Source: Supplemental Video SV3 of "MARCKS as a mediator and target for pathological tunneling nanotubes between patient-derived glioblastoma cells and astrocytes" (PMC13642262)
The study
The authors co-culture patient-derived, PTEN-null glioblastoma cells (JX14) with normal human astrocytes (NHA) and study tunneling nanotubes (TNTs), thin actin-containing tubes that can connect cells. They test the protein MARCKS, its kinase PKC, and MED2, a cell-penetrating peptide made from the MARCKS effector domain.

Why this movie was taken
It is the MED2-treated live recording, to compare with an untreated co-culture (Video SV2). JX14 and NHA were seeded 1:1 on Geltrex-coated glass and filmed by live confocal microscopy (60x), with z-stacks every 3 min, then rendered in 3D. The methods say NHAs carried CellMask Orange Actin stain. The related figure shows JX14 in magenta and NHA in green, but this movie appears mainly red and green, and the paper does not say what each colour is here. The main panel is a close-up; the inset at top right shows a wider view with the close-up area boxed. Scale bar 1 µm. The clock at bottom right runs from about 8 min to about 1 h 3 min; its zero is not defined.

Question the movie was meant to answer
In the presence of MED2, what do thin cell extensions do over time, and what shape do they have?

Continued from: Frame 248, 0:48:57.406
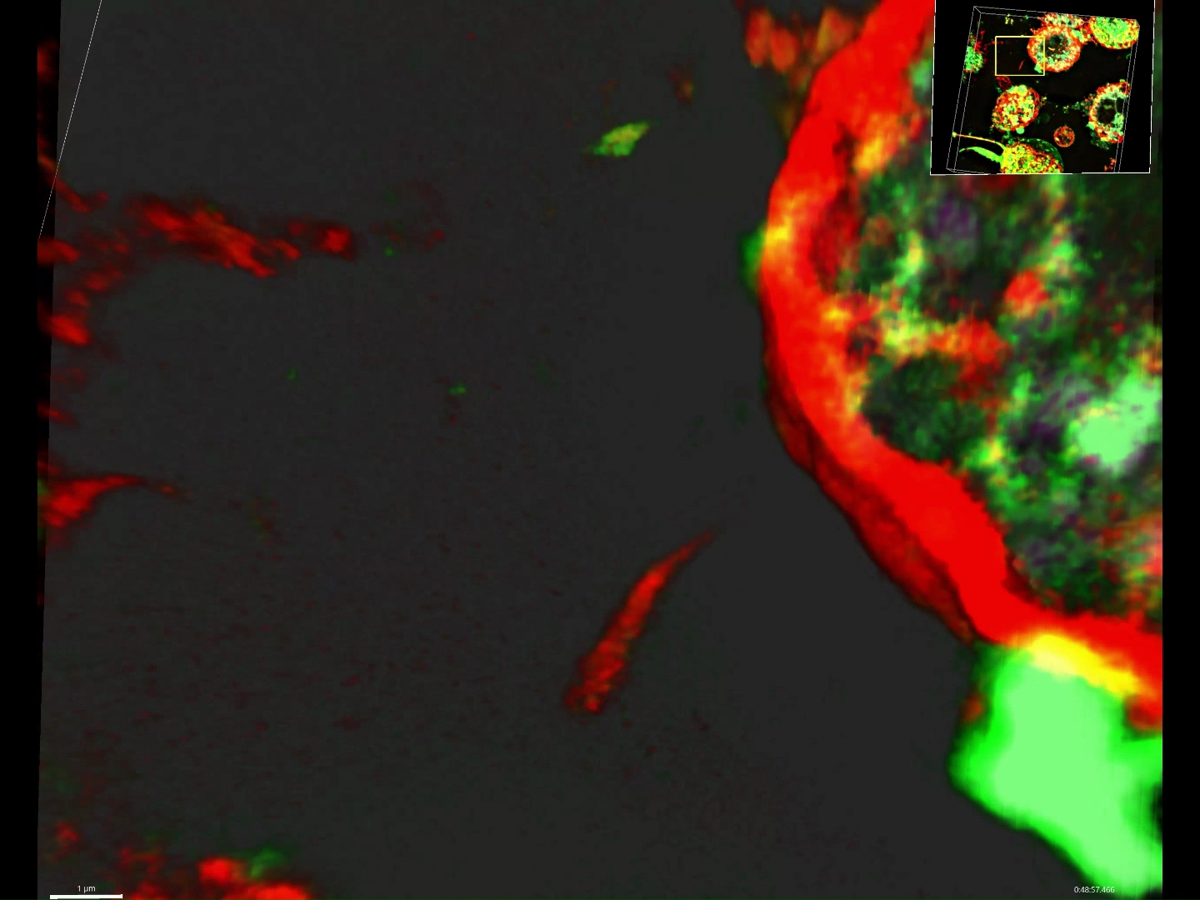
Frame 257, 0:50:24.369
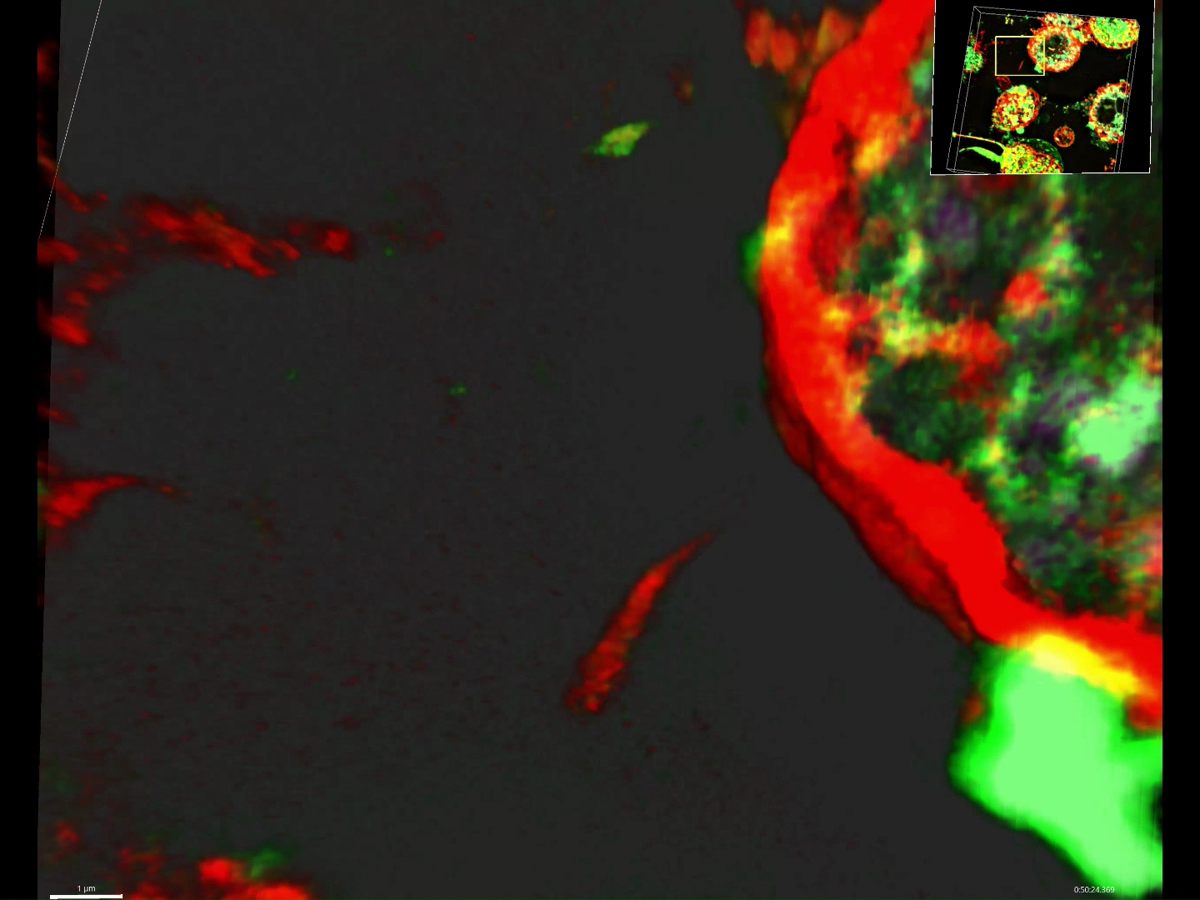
Neither cell visibly changed over this minute and a half. The process keeps its length of about 3 µm, its new tilt and the gap of about 1.5 µm from the cortex, and the other cell's strand and lower thread are the same. The internal compartments, the dual-labelled body in the gap and even the faint loose puncta also repeat exactly, so this is most likely one volume still on display rather than a pause in the cells' activity.

The interval therefore neither supports nor weakens the idea of a broken neck. The slow swing is seen across many volumes, but the widening of the gap still rests on a single step. A loosely held remnant should drift further from the cell in later volumes, whereas one still joined by an undetectably thin neck should stay within its reach or regain a visible base. MED2's role remains untested here.

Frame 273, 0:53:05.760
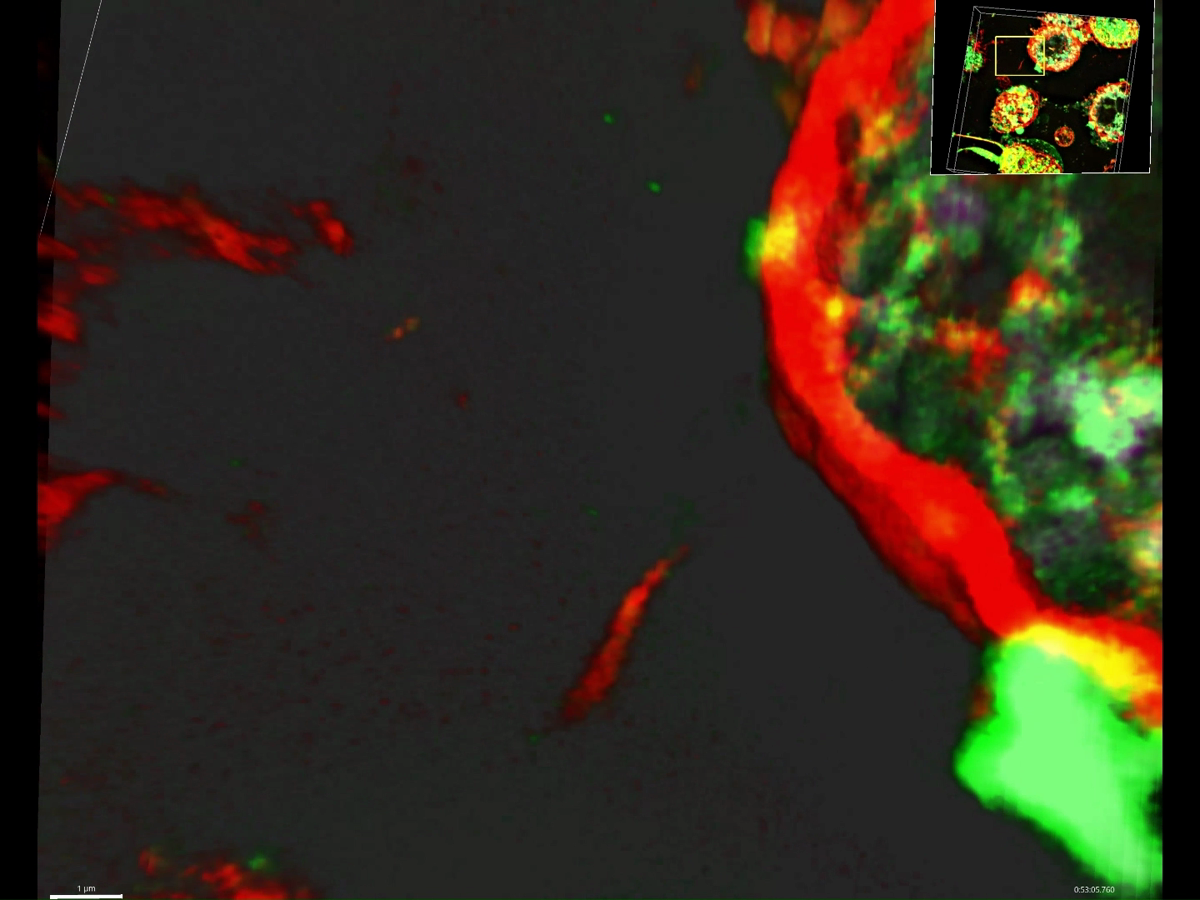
The process draws further from its cell, which supports a broken neck. With the cortex almost still, the end nearest the cell lies about 0.4 µm further away, widening the gap to about 2 µm, and no base has reappeared. The shaft tilts by a further 3-5°, and its tip has moved only about 0.2 µm. That pattern suggests slow displacement of a loosely held remnant plus some loss at the near end, as the visible length falls slightly, to about 2.9 µm. The tip has dimmed and tapered, so actin or membrane may be leaving there too. Bleaching or a depth shift could look similar, and the changing interior shows that the slab's depth is probably still moving.

The other cell's strand resolves into thinner fibres, with a distal piece more clearly separated, so both cells' extensions are discontinuous and neither spans the gap. The dual-labelled body has gone, consistent with loose material. Inside the large cell, compartments differ again and the vacuole-like outline blurs. All this appears in one step between volumes, and MED2's role remains untested here.

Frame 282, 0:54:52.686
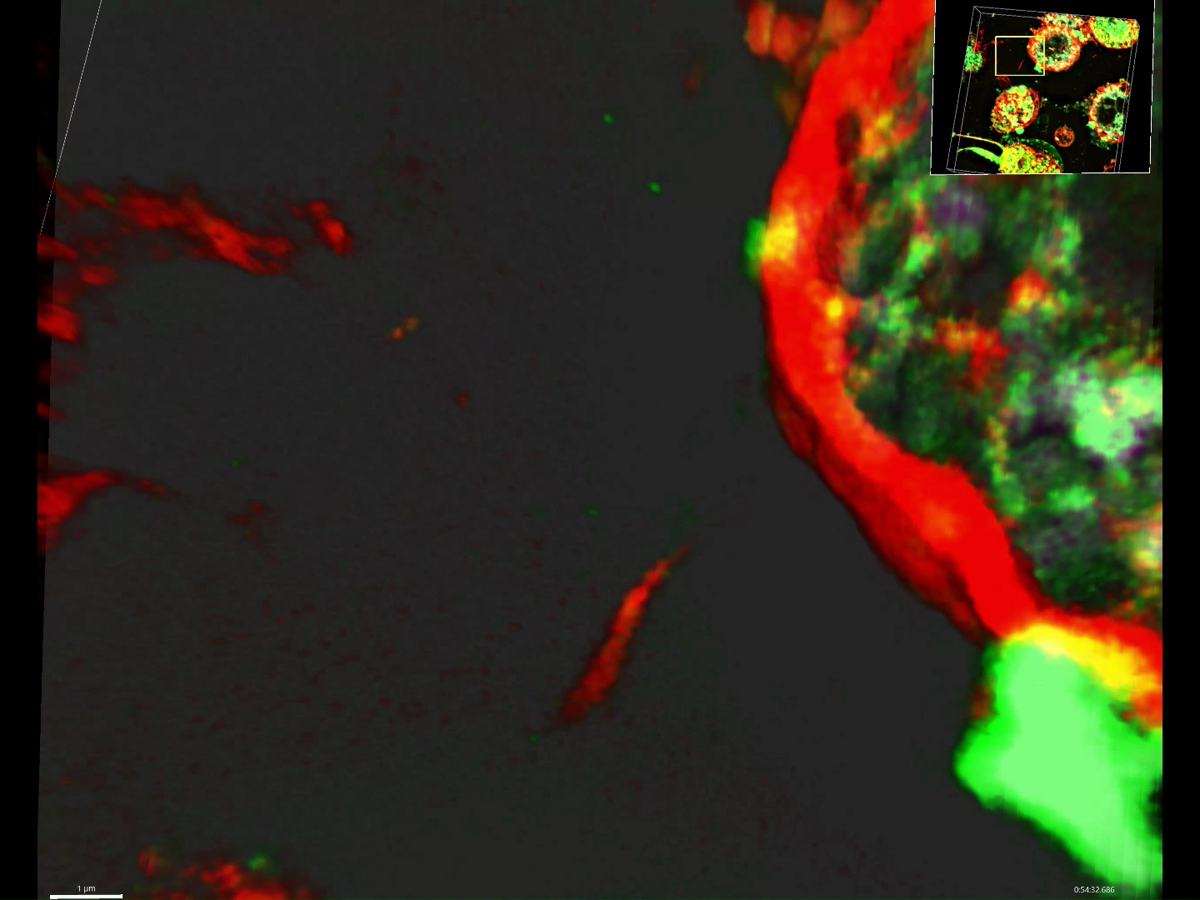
Neither cell visibly changed over this minute and a half. The detached-looking process keeps its length of just under 3 µm, its tapered ends and its gap of about 2 µm from the cortex, and the other cell's thin fibres and separated distal piece are the same. The large cell's internal compartments and the faint loose puncta also repeat exactly, so this is most likely the same volume still on display, not a pause in actin turnover or organelle movement.

The interval therefore adds nothing for or against a broken neck, and the absence of a base here is not a second, independent observation. The near-end loss I inferred still rests on one step between volumes. Further shortening in the next volume would suit a remnant losing actin or membrane without supply from its cell. MED2's role remains untested here.

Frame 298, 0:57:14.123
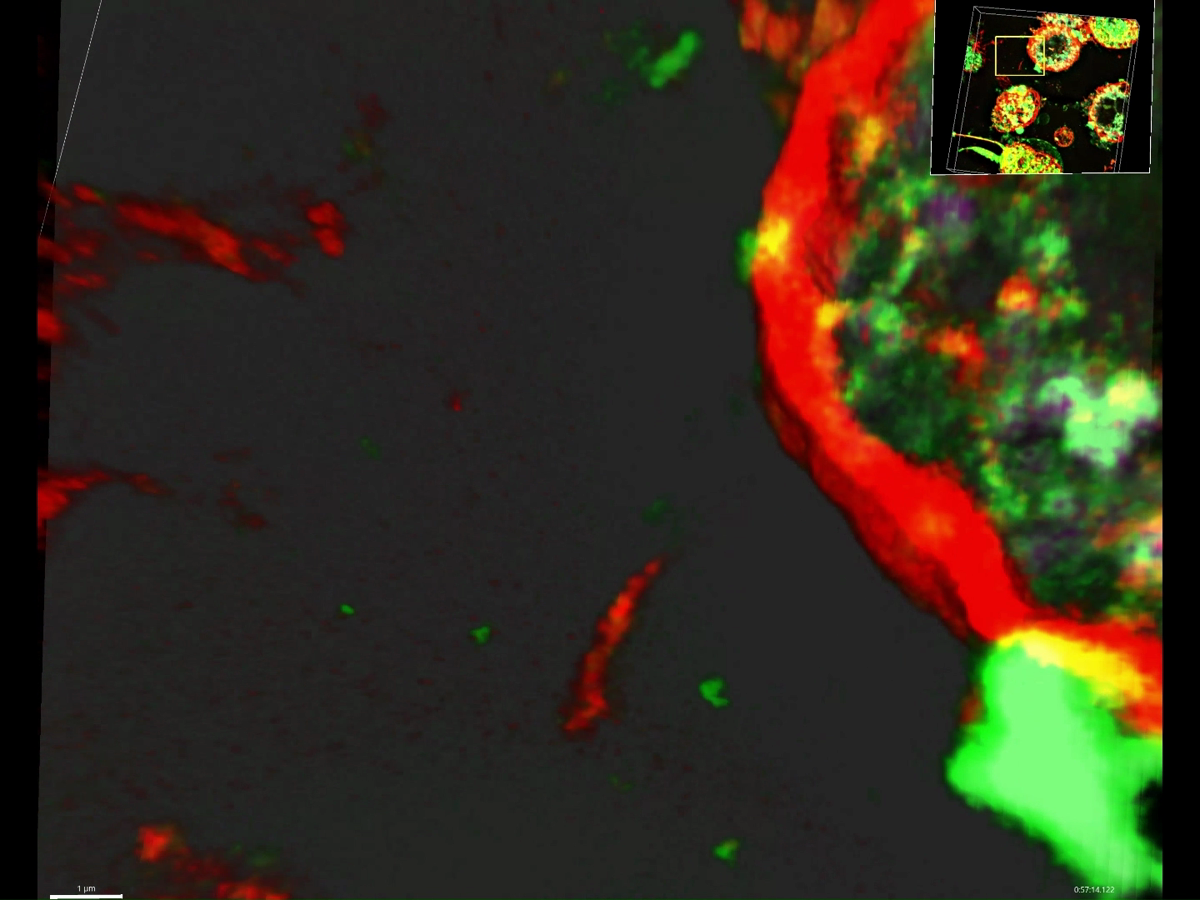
The process keeps turning and drawing away from its cell, which further supports a broken neck. Allowing for the cell's drift of about 0.1 µm, its near end lies roughly 0.3 µm further away, the gap is about 2.3 µm and no base has reappeared. The shaft tilts by a further 5-7° and bows slightly, while its tip moves about 0.2 µm, so neither end is firmly fixed. A flexible remnant lying loosely on the Geltrex would behave this way.

The shaft is about 2.8 µm long, hardly less than before, and its tip is broader and brighter. The remnant is therefore not clearly shrinking, and the small loss at the near end could be tilt in depth. The brighter tip argues against the steady loss of actin or membrane there that I suggested earlier.

Several puncta carrying only the other label appear in the gap without touching the shaft, probably as loose vesicles or debris rather than cargo. The knobby projection still has not elongated, the other cell's strand gains no reach, and MED2's role remains untested here.

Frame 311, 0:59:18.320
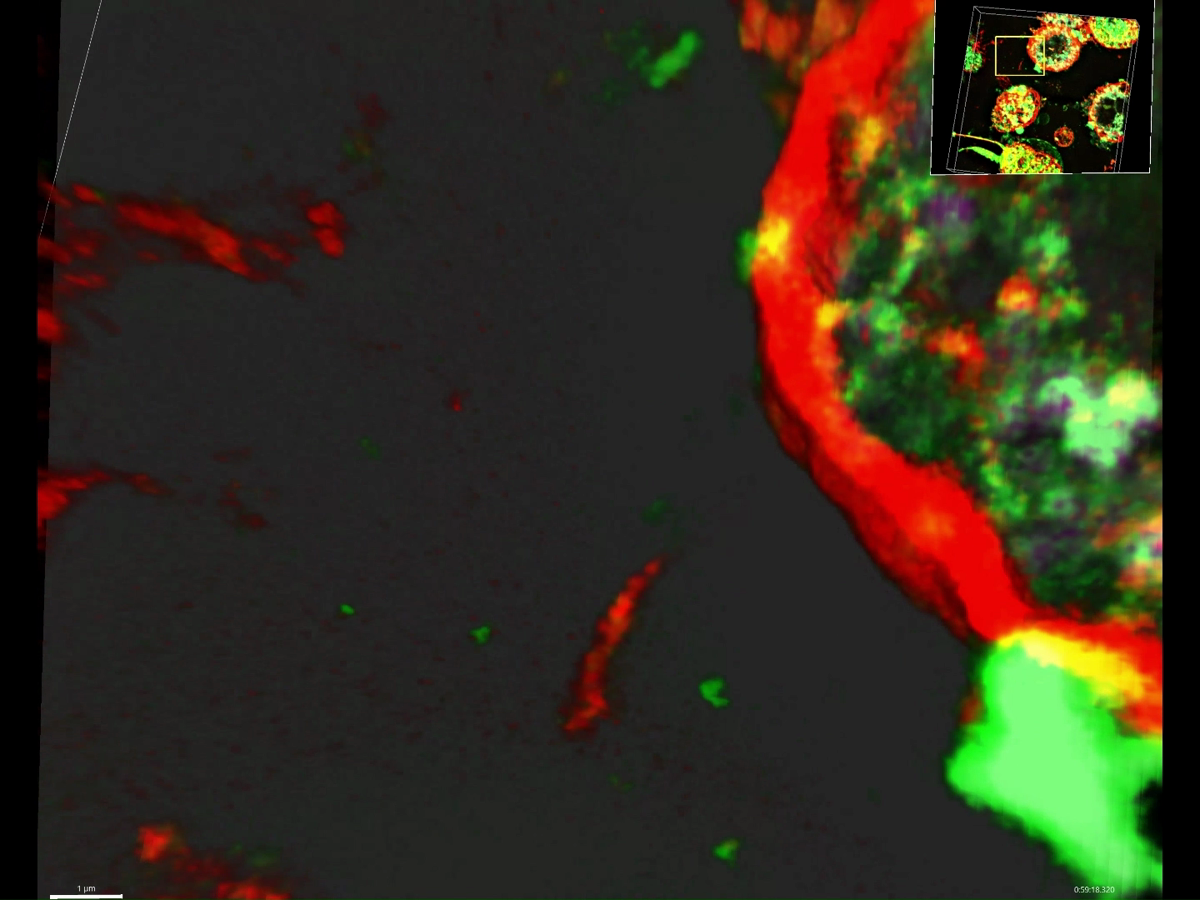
Neither cell visibly changed over these two minutes. The detached-looking process keeps its length of about 2.8 µm, its slight bow, its broad tip and its gap of about 2.3 µm from the cortex, and the other cell's strand gains no reach. The large cell's internal compartments and the puncta in the gap also repeat exactly. Free particles would rarely stay so still, so this is most likely the same volume still on display, with any actin turnover or organelle movement going unseen.

The interval therefore adds no evidence for a broken neck or for the puncta being loose. The tip has shifted by 0.2-0.4 µm in several earlier steps, so any adhesion to the Geltrex is probably weak or intermittent. MED2's role remains untested here.

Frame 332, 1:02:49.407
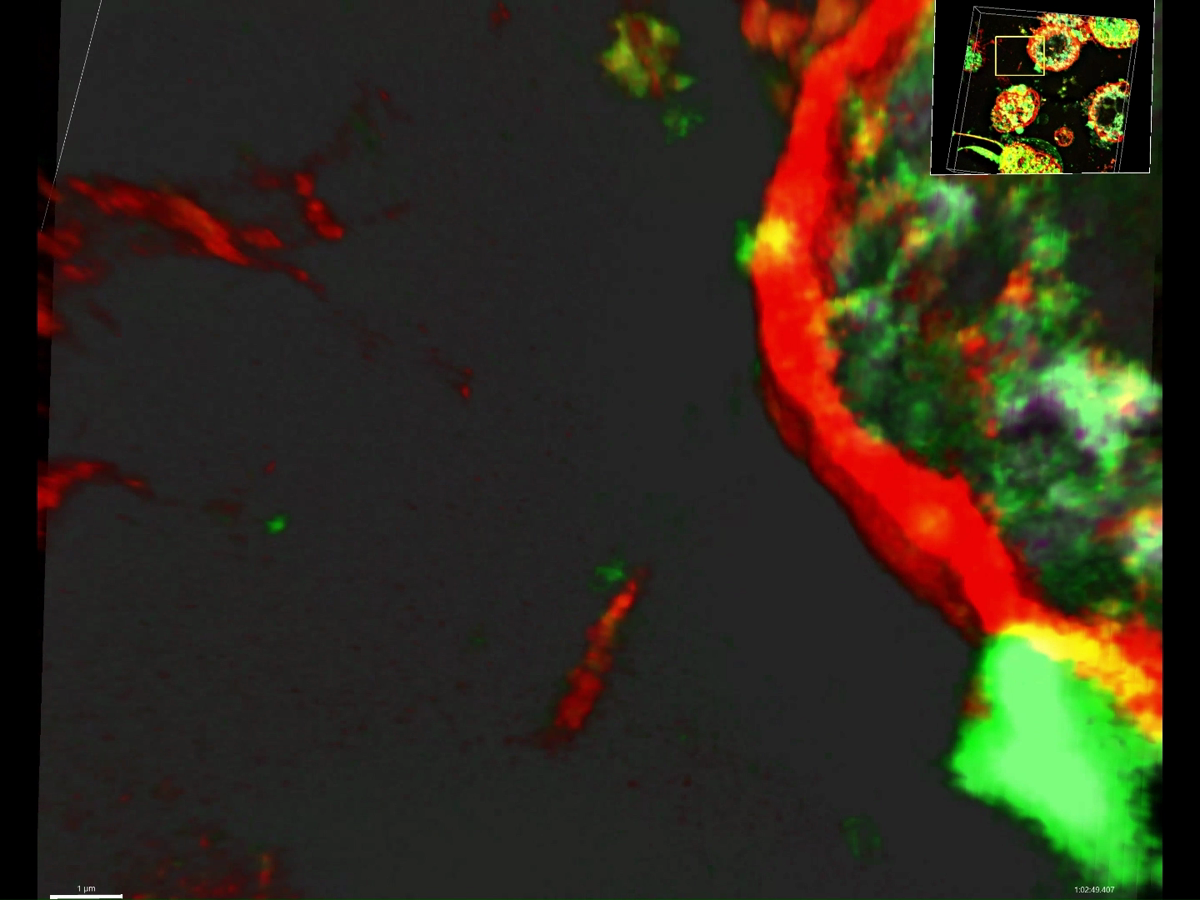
The process continues to recede from its cell, mainly at its near end, which fits a separated remnant. With the cortex almost still, that end lies 0.3-0.4 µm further away, the gap is about 2.6 µm, no base has reappeared and the bow has straightened. The tip shifts by little more than 0.1 µm and has dimmed. The bright shaft is about 2.5 µm long, down from 2.8 µm, but a faint tail beyond the tip keeps the total near 2.9 µm, so loss of actin or membrane, bleaching and tilt in depth all remain possible. A small punctum now touches the near end, but one contact does not show cargo transport.

The other cell's strand gains a faint, beaded thread of about 2.5 µm, ending roughly 4 µm short of the large cell. Because an isolated punctum already lay near its end, this may be an existing thin process becoming detectable rather than new growth.

The earlier puncta have gone, consistent with loose vesicles or debris, and compartments inside the large cell look different again. Extensions in this close-up persist, appear to break or fluctuate without a visible bridge, but attributing that to MED2 needs a matched untreated recording.

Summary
In other work, MARCKS links PIP2-rich membrane to actin, so MED2, which carries its effector domain, could plausibly alter cell extensions. Here a large rounded cell of unassigned type maintains one process, about 5 µm long at 8 min and nearer 4 µm by 16 min. Between 8 and 33 min, compared at similar depth, its bright shaft shortens from about 3.7 to 2.8 µm, straightens and swings by about 15°.

A second process, about 3.5 µm long with a swollen tip, is clear only at 16-24 min. Its arrival and departure coincide with a shift in imaged depth that later reverses: the cell's interior at 26 min repeats that at 14 min. It probably entered and left the slab, so its lifetime and growth rate are unknown.

By 41 min the first process's thin neck has faded. From 49 min the gap to the cortex widens, and by 63 min the shaft is about 2.5 µm long and 2.6 µm away. It has probably broken off. The opposite cell's strands fluctuate without crossing the gap. Volumes about 4 min apart hide faster turnover.

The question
The movie answers this partly. In the presence of MED2, the close-up shows few, short, uneven extensions that end freely: thin-based and thicker distally (8-22 min), beaded or swollen-tipped (16-24 min), then tapered and rod-like (from 29 min). One stays visibly joined for about 30 min, then appears to separate (41-63 min). None there forms a demonstrated bridge or carries visible cargo. The early contact with a lobed cluster (8 min) was gone by 12 min, and the cluster was absent when the same depth returned at 33 min.

In the inset, however, a faint beaded thread runs between two other cells at 8-33 min and is hard to trace after about 41 min. It is the best candidate for a connection, but too poorly resolved to confirm, and depth may explain its fading.

The movie cannot show whether MED2 causes these shapes or losses. The untreated film holds only four volumes over about 9 min, in an oblique view. Its cells reach toward each other with thicker processes, which also come and go between volumes. Matched views and counts from many cells are needed.

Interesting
1. The process appears to fail at its neck, leaving a distal remnant (41-63 min). This could be one way cells shed actin-containing membrane; retraction fibres are known to break (PMC11473597). I am moderately confident of separation, because both ends move relative to the cell, but the depth also keeps changing and no earlier depth returns. Deeper, faster stacks with separate membrane and actin markers, plus photobleaching the shaft to test for resupply from the cell, would help.

2. The process swings by roughly 45° in one direction between 16 and 63 min, beginning while its neck is still visible. It may pivot on a flexible base with a tip that only weakly adheres. The swing is clear, its cause a guess. Imaging adhesion proteins, fascin and MARCKS in many processes, with and without MED2, would test it.

3. A body carrying the other label stays against the large cell all hour, with both signals overlapping at the interface (8 min and 33-63 min, when the depth exposes it). It could be lasting adhesion or engulfment, which might matter more for exchange than thin processes. Attachment is likely, but bright-signal overlap could mimic mixing. Electron microscopy and a dye-transfer assay would distinguish these.

